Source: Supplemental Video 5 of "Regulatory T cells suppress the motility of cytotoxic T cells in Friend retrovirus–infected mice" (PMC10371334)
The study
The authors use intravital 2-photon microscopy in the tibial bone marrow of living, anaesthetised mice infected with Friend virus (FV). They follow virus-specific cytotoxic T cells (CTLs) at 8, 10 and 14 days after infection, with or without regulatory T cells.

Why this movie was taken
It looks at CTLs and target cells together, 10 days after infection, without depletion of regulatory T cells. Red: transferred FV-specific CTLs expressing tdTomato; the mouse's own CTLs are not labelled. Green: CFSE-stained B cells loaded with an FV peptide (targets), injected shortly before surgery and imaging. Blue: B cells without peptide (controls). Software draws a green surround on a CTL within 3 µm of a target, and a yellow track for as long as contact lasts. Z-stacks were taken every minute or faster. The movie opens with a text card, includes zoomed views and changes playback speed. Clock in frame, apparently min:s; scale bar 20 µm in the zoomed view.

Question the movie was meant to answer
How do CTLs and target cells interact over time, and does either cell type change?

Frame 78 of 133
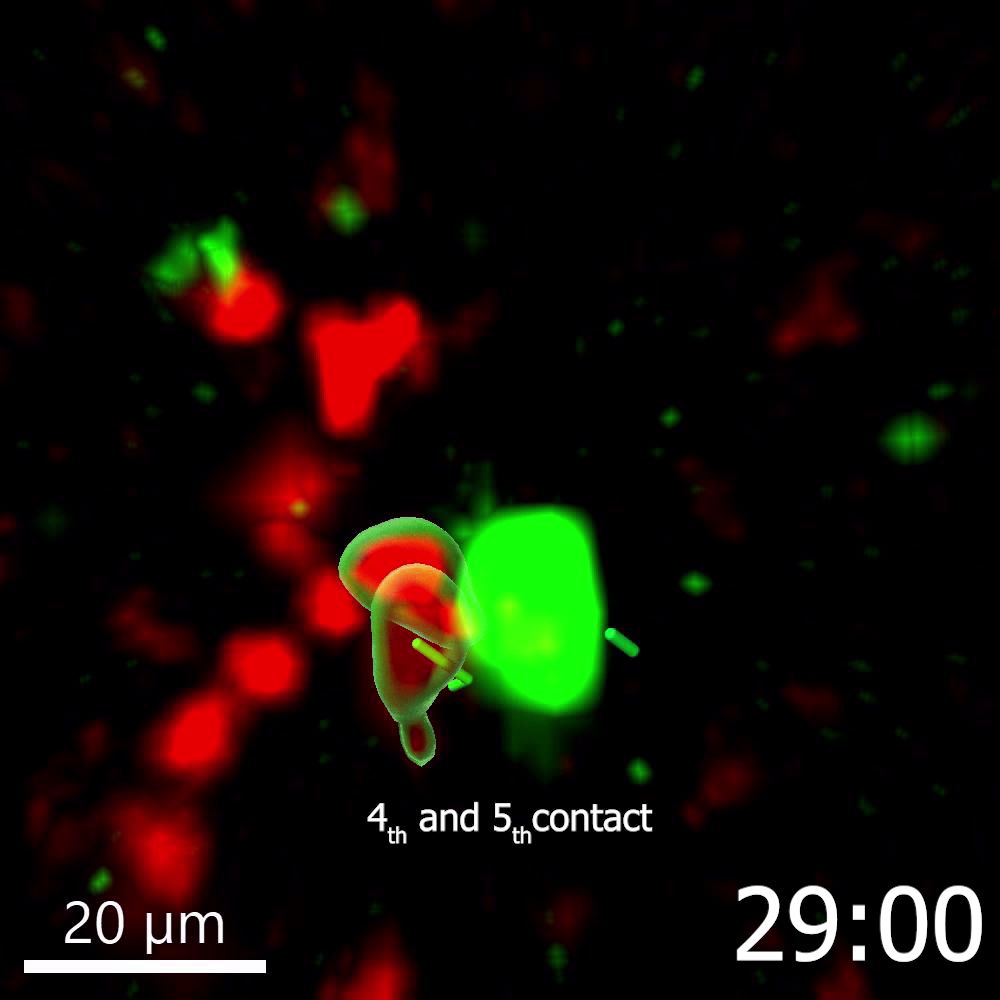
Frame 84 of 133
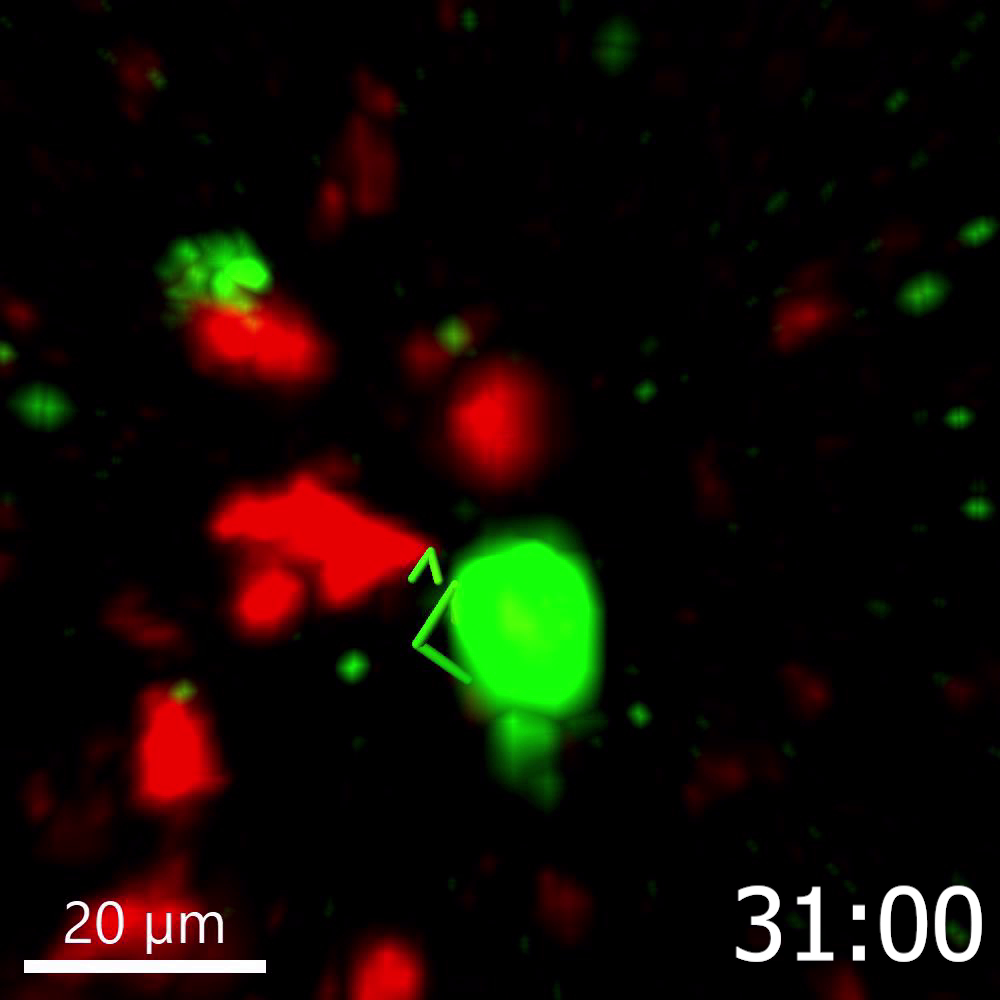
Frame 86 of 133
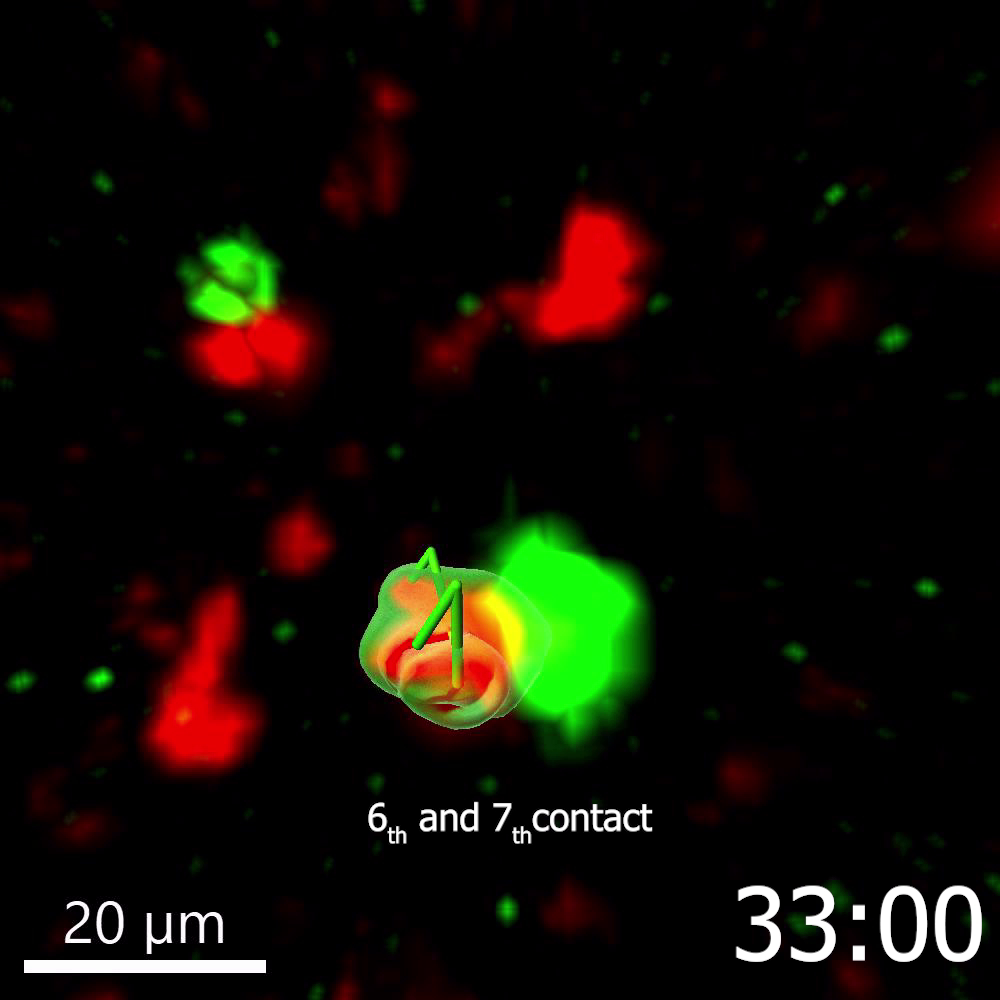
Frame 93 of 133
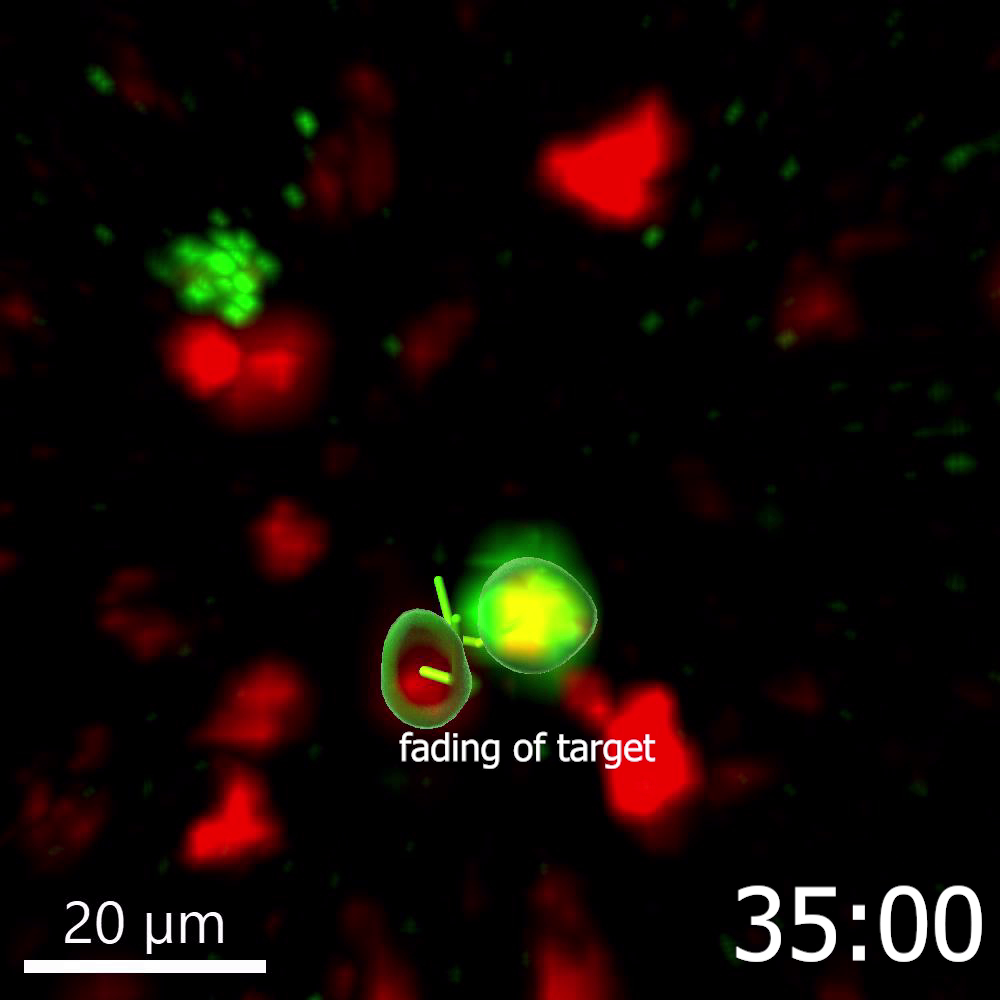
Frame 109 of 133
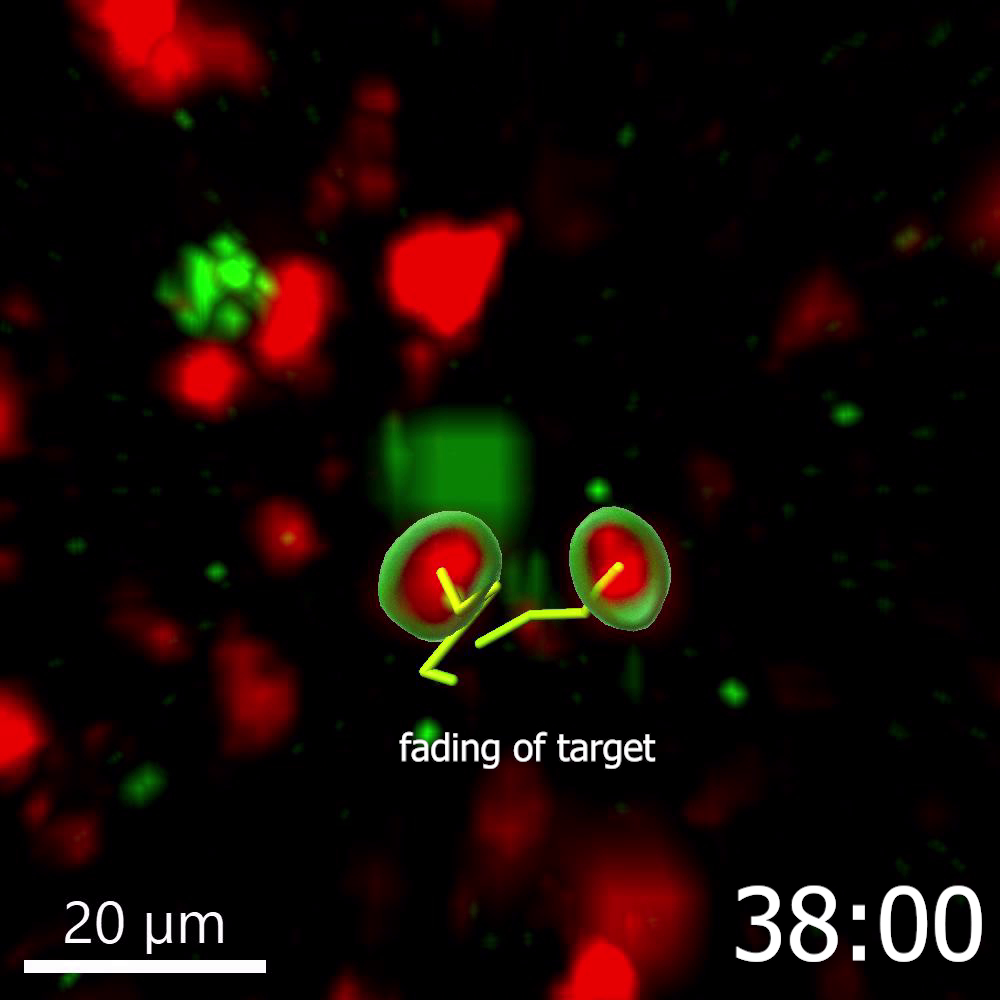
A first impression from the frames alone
Target CFSE collapses within one to two minutes, after about 33 minutes without lasting loss. Seen: the target keeps a large, strong CFSE body through seven marked contacts. It is still strong at 34:00, small and dim at 35:00 and nearly gone by 37:00, while the granular CFSE body nearby stays bright. Established: perforin pores and late apoptotic membrane failure can release cytosolic protein-bound dye, and B lymphoma cells are described as dying in a yes/no fashion (PMC8410835). Inference: a step after a plateau suits a threshold being crossed. It could be the last of several accumulated hits or a single decisive one, and the movie cannot separate these. Rapid departure from the imaged depth is the main rival, since the target was about as dim at 0:00 as at 35:00. A saturated display could also hide gradual earlier loss.

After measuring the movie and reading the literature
One target's bright dye vanishes, leaving faint remnant
In one target cell, the bright green core was lost within about three minutes after repeated touching by killer T cells while a dim remnant lingered for several more minutes; this is the kill the paper itself shows, and the one other target loss I could follow was slower.

The tests that would show death and its cause (raw unsaturated stack, death reporter, perforin-deficient CTLs, peptide-free controls) cannot be run on these movies. What follows concerns one cell.

The main target is a CFSE-stained, peptide-loaded B cell that the authors chose as their example of a kill. I measured it once per clock minute because slow-motion frames are repeats. Its saturated core is level during the period of the first five marked contacts (21-32 min, median 18,154 px, slope p=0.89). It is then 83%, 68%, 20% and 1% of that median at 33, 34, 35 and 36 min, and does not return by 47 min. The nearby granular body and a static red structure do not fall with it. So the collapse is real and local.

Three measurements weaken the first reader's wording. A dim, blurred body appears up-left and peaks at 38 min, when the area above a low threshold is back to about two thirds of the 34 min value. The plateau is clipped, so slow earlier loss is invisible. The fall may start at 33 min beneath CTL overlays.

The other movies limit it further. In Video 3 a persisting target drops to eight or fewer saturated pixels in 5 of 21 frames; four recover at once and the last is the end of the movie. A one-minute drop therefore proves little; the 12 min without return is the stronger evidence. In Video 4 one isolated target fades over about 5 min into a scattered dim cloud, after a slower decline. The fast version is thus 1 of 3 targets followed.

Ordinary killing is the best account (about 75%): soluble dye escapes and a faint corpse remains. The 13-17 min from first contact fits the <5-25 min quoted for leukocyte targets, and sudden fluorescence loss is known for necrosis of CTL-attacked B leukaemia cells. Departure from the imaged depth (about 15%) remains open because of the 38 min rebound, though the target had moved at most 4.8 um/min in xy.

The threshold claim does not follow. Perforin can deliver a lethal hit while the membrane still excludes dye, so dye loss may come after the decisive hit. Contacts with an already dying cell are counted as extra hits. Endogenous CTLs are invisible, and the authors say the number of contacts cannot be known.

The paper already reports this event: fading is its definition of killing and Figure 6A shows this cell from 22 to 42 min, residue included. Only the minute-by-minute timing is added.

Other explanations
1) Intact target leaves the imaged depth or is covered, with its edge seen later (about 15%). For: blurred residue with area rebounding to about two thirds at 38:00. Against: xy movement was median 1.9, max 4.8 um/min for a body about 18 um wide on the saturated display; neighbours steady; residue then fades and is gone by 46:00. Raw stack would decide.
2) Sampling or reconstruction dip (about 3%). For: Video 3 one-step drops are as deep (sum 1,592 to 473). Against: 4 of 5 such dips recover in one frame, the fifth is censored; here 12 min without return.
3) Channel subtraction under CTLs (about 2%). For: Methods subtract channels from each other and CTLs cover the target at 33-36 min. Against: strong green survives inside red at 34-35 min, and the core does not return when the CTLs separate.
4) Uptake or removal by CTLs or phagocytes (about 5%). For: remaining green at 35-36 min lies mostly within CTL outlines. Against: projection gives the same picture.
5) Gradual loss hidden by saturation: can coexist with death, not excluded.

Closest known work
Nearest: PMC10371334 (opened), the same cell and event, reported as fading after multiple contacts. Left as new: only minute-by-minute timing of one cell.
PMC8410835 (opened): serial CTL hits add up in solid-tumour cells, B lymphoma killing described as binary, leukocyte targets die in <5-25 min; uses calcium reporters and many cells.
PMC7793284 (opened): models of in vivo killing; contacts with already dying cells ('zombie contacts') can make a constant kill chance look like accumulation.
PMC9043813 (opened): CTL-attacked NALM6 B leukaemia cells show a 'sudden drop' in fluorescence at secondary necrosis, and parallel signal loss in primary necrosis; in vitro, encoded reporter.
PMC3171411 (opened): perforin doses that deliver granzyme can leave propidium iodide excluded, so bulk dye loss need not mark the lethal hit.
PMC7681101 (opened, one passage): intravital calcium and caspase reporters in liver tumour cells.

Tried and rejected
Field-wide focus or gain loss: not supported. Repeated slow-motion frames: handled with one frame per clock minute. Contact-linked gradual fade: no slope at 21-32 min; a whole-record decline (rho -0.49, p 0.008) depends on 4-8 min, before any marked contact. Total green sums at 34-41 min are inflated by overlays.
Corrected from the first draft: Video 4 is not unscoreable, and its lost target is slower; not every Video 3 dip recovers, since the last frame is a dip; the largest one-minute step 'to 0.80' covered only 4-32 min, and 32 to 33 min is 0.67. In Video 4, green reappears near the lost target's site from frame 126; it could not be assigned to the same or another cell, so even that loss is not certain. Searches found no closer report.

